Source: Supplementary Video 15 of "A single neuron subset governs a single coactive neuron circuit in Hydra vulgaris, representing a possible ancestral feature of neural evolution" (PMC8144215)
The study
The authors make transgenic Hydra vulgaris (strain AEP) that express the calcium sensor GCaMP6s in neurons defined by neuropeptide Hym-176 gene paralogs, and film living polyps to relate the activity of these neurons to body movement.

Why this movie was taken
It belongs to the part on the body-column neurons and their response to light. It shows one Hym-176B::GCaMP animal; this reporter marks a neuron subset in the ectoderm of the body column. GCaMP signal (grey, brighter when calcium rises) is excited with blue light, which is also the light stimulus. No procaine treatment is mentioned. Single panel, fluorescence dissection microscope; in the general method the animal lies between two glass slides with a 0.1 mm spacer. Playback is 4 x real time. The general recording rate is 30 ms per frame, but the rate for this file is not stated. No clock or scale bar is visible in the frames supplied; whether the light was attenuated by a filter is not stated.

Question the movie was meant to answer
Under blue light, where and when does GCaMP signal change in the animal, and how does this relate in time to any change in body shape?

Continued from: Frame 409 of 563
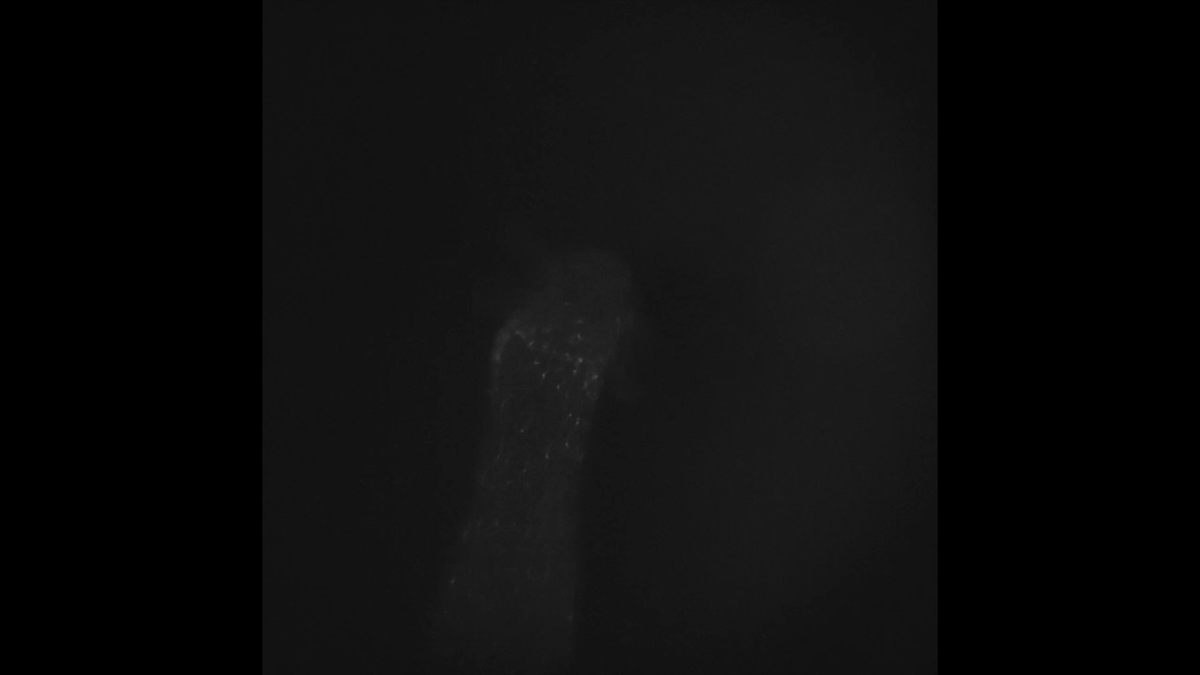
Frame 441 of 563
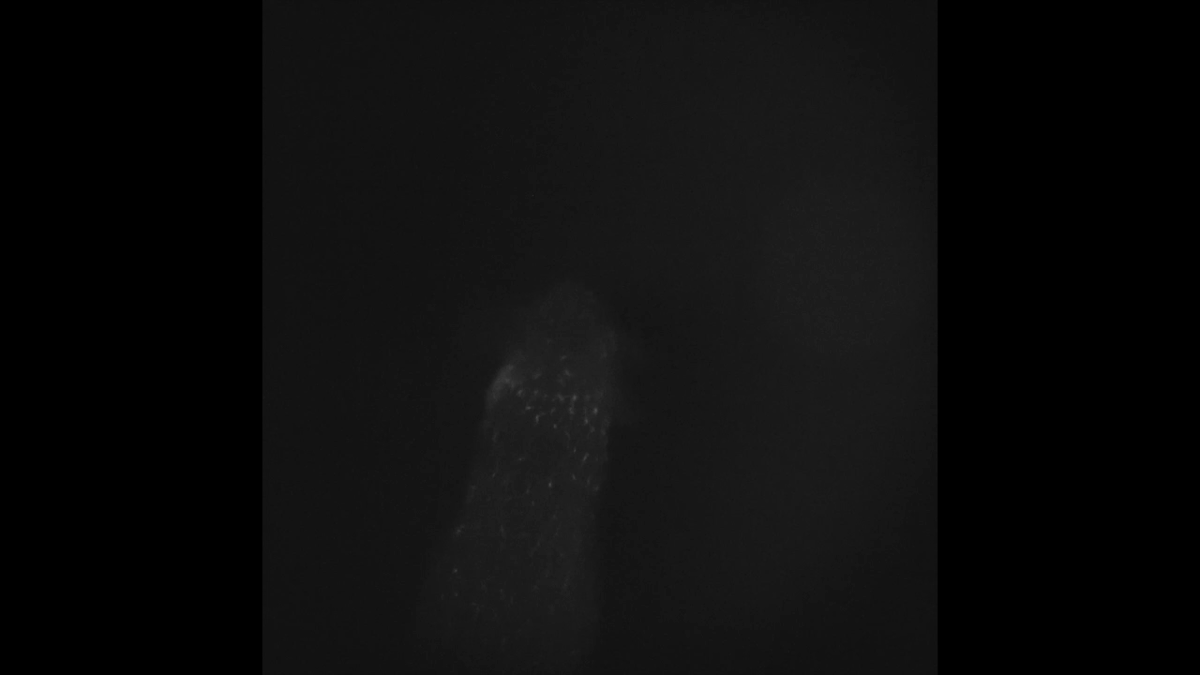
The polyp nearly pauses its contraction, then shortens again in one abrupt step. For most of the interval the head barely moves footward, and the column only rolls or tilts slightly as the bend keeps opening. Then the head and upper-column neurons drop rapidly toward the foot, the cells in the patch crowd lengthwise into a crosswise band, and the column widens. Lengthwise ectodermal fibres shortening around gut fluid explain this, and the step resembles the pulses of a Hydra contraction burst.

The Hym-176B neurons dim by about a quarter during the pause, then brighten together in a new pulse, in the patch, along the outer flank, and as cells and fine streaks down the lower column. The pulse follows the previous one by roughly 50 frames. Its rise is already visible at frames 436-437, while the head end stays still until 438, so the neurons lead the visible movement by one or two frames. Crowding or refocusing caused by the step cannot explain brightening that comes before it, although both may add to the later part. The order fits these neurons triggering the muscle, without excluding a shared upstream trigger.

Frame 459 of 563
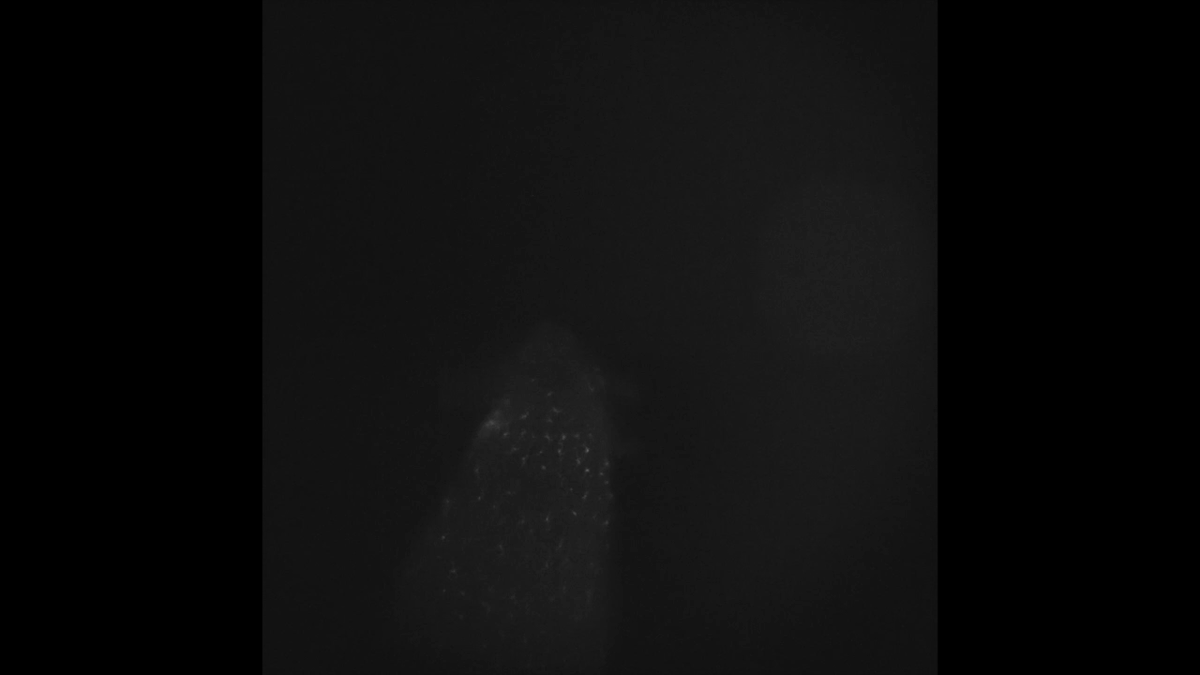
The polyp completes the same contraction step and then slows. The head and upper-column neurons move quickly footward at first, then almost stop. A bright neuron on the lower outer flank barely moves footward and instead shifts outward, so the tissue between it and the patch shortens by roughly a quarter while the column broadens into a cone. Ectodermal fibres shortening around nearly constant gut volume would do this. The slowing could mean weakening muscle drive or rising resistance from the compressed tube; the polyp does not re-extend.

The Hym-176B neurons stay lit through the fast phase, then the outer-flank haze and the fine lower-column streaks soften as shortening slows, while many cell bodies remain distinct. Calcium falling after a firing pulse, with slow GCaMP6s decay in the cell bodies, fits this, though the thickening tissue may also move neurites out of focus. No second shared rise appears, so this looks like the tail of one pulse.

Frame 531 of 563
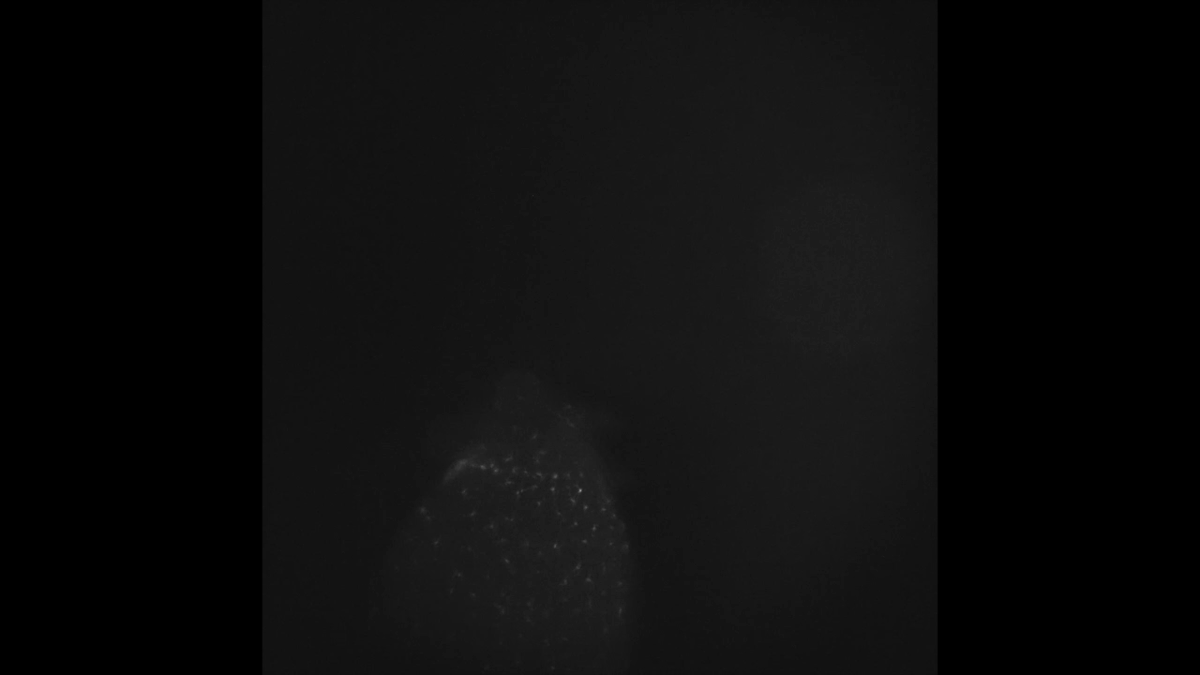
The polyp contracts in two more discrete pulses. It first nearly holds its length while the Hym-176B neurons dim by about a third. Then, in one abrupt step, neurons brighten together from the crosswise band down to the lower column, the head drops footward and the column broadens. Shortening slows and the signal falls by more than a third, before a second shared brightening that reaches at least the same level, with one band neuron standing out, although the head end now moves only about a third as far. The column hardly re-extends between steps, so shortening accumulates, as in the contraction bursts known from Hydra. The smaller movement for a similar calcium pulse suggests the compressed tube resists further shortening.

These repeats make it more convincing that the subset fires with each pulse, and they show the order. Cells start to brighten at about frames 483 and 522, one to four frames before the tissue moves footward, and in the second pulse more than half of the rise is complete while the cells are still in place. Movement and refocusing therefore cannot cause the start of the signal. The two pulses are about 40 frames apart. Between them cell bodies stay visible, probably because GCaMP6s decays slowly. The band neurons crowd into a row along a crease below the head, probably ectoderm folding as lengthwise fibres shorten. Blue light may be sustaining the burst, but without a dark interval a spontaneous one remains possible.

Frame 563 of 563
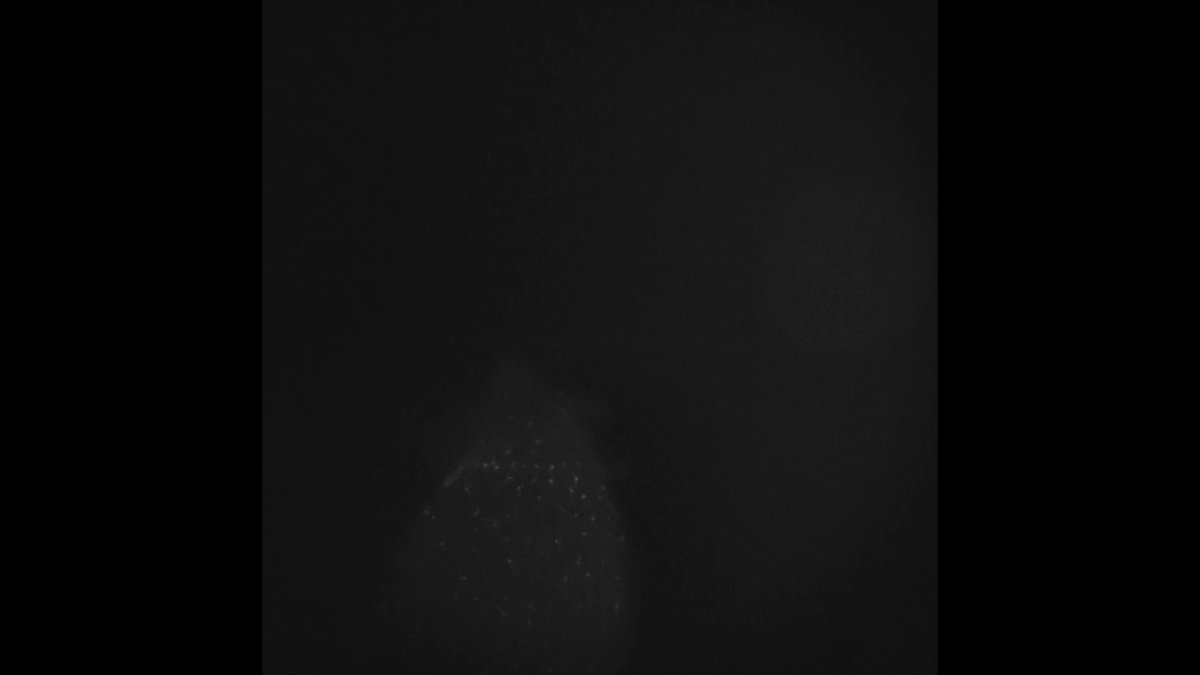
The polyp stops contracting and begins to relax, after its Hym-176B neurons have already started to dim. During the first half of the interval the column holds its shape while neurons from the band to the lower column fade together, including the standout band neuron, and the fine neurites blur away. Only later do the head and band neurons edge headward, while lower cells move little lengthwise and one flank draws inward. The column thus lengthens and narrows slightly, the first clear sign of re-extension since the burst began.

Calcium is probably falling after the last pulse, letting the lengthwise ectodermal fibres relax; elastic recoil, perhaps with endodermal ring fibres, could then lengthen the tube. Because many cells dim while nearly stationary, tissue crowding cannot explain the whole signal, though bleaching or a small focus shift might contribute.

The movie ends with the polyp still strongly shortened. It links this subset's shared activity to contraction pulses, but proves neither that these neurons cause them nor that light triggers them.

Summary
A Hydra polyp shortens when lengthwise fibres in its ectodermal epithelial cells contract around gut fluid, under the control of a diffuse nerve net. Other work assigns Hym-176B neurons to the ectodermal contraction-burst circuit [PMC10942621]. Times are frame numbers, because the file's frame rate is not stated.

In frames 1-67 the polyp bent slowly while the Hym-176B neurons showed no widespread calcium signal. By frame 139 a few cells had lit in the upper column, rising to roughly twenty by frame 279, probably in part because the column rolled. These gradual changes came without shortening. The cells then dimmed together, and from about 337 the neurons fired a series of five shared pulses, each with a fast rise and a slow decay, starting near frames 337, 383, 436, 483 and 522. The first was confined to the upper and middle column and was followed by about a tenth of local shortening. From the second onward the pulses reached the lower column and the whole visible column contracted. Shortening accumulated, turning a slender tube into a broad cone. After the last pulse the neurons dimmed, and from about 547 the column began to re-extend.

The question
GCaMP signal appeared first in scattered upper-column neurons (by 139-279), then as a shared pulse over the bend and mid-column (337-351), then down to the lower column (from 383). Each of the five shared pulses was paired with shortening or faster shortening, whereas slow bending (23-279), head rounding (279-335) and slow shortening (351-373) occurred without a new pulse. In four of the five pulses brightening began first, by one to four frames; in the pulse at 383 the two started within about a frame. Dimming preceded re-extension.

Because the signal starts before the tissue moves, movement, crowding and refocusing cannot explain its onset, though they may add to its size. The paper's procaine-treated Hym-176B animal (Supplementary Video 14) supports this: its neurons brighten and decay in a similar repeating pattern while its column stays almost still. Timing and place therefore fit these neurons driving contraction, but causation was not tested here.

The movie does not settle the role of light. Light was presumably on throughout, the pulses came late, and there is no dark interval or light-off control. In the untreated Hym-176B animal of Supplementary Video 2, pulses with shortening began far earlier in the file, so the delay from the start of recording is not fixed.

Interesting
1. The early pulses did not involve the column equally: the first stayed in the upper and middle column, and the second appeared at the bend and built up last in the lower column. The head end may start the pulse and recruit the rest. Confidence is moderate, because the lower column was also less well focused; the procaine-treated animal shows a similar lag of the foot-side column. Faster volumetric imaging with a calcium-insensitive second fluorophore would test it.

2. The polyp bent strongly without a shared Hym-176B pulse (23-279), so bending may use other neurons or epithelial activity. That no such pulse was visible is fairly certain; the alternative source is a guess. Imaging epithelial GCaMP together with this subset, or ablating the subset and scoring bending and contraction separately, would test it.

3. Shortening accumulated in steps about 40-50 frames apart, with cell bodies lit between them. Each pulse arrived before the column had clearly relaxed, so the pulses summed, and the last moved the head end least although its calcium signal was the highest. Confidence in the steps is high; whether resistance of the compressed tube or weaker muscle limits the last one is open. Length and force measurement with a faster indicator, repeated across light and dark intervals, would test this and the role of light.

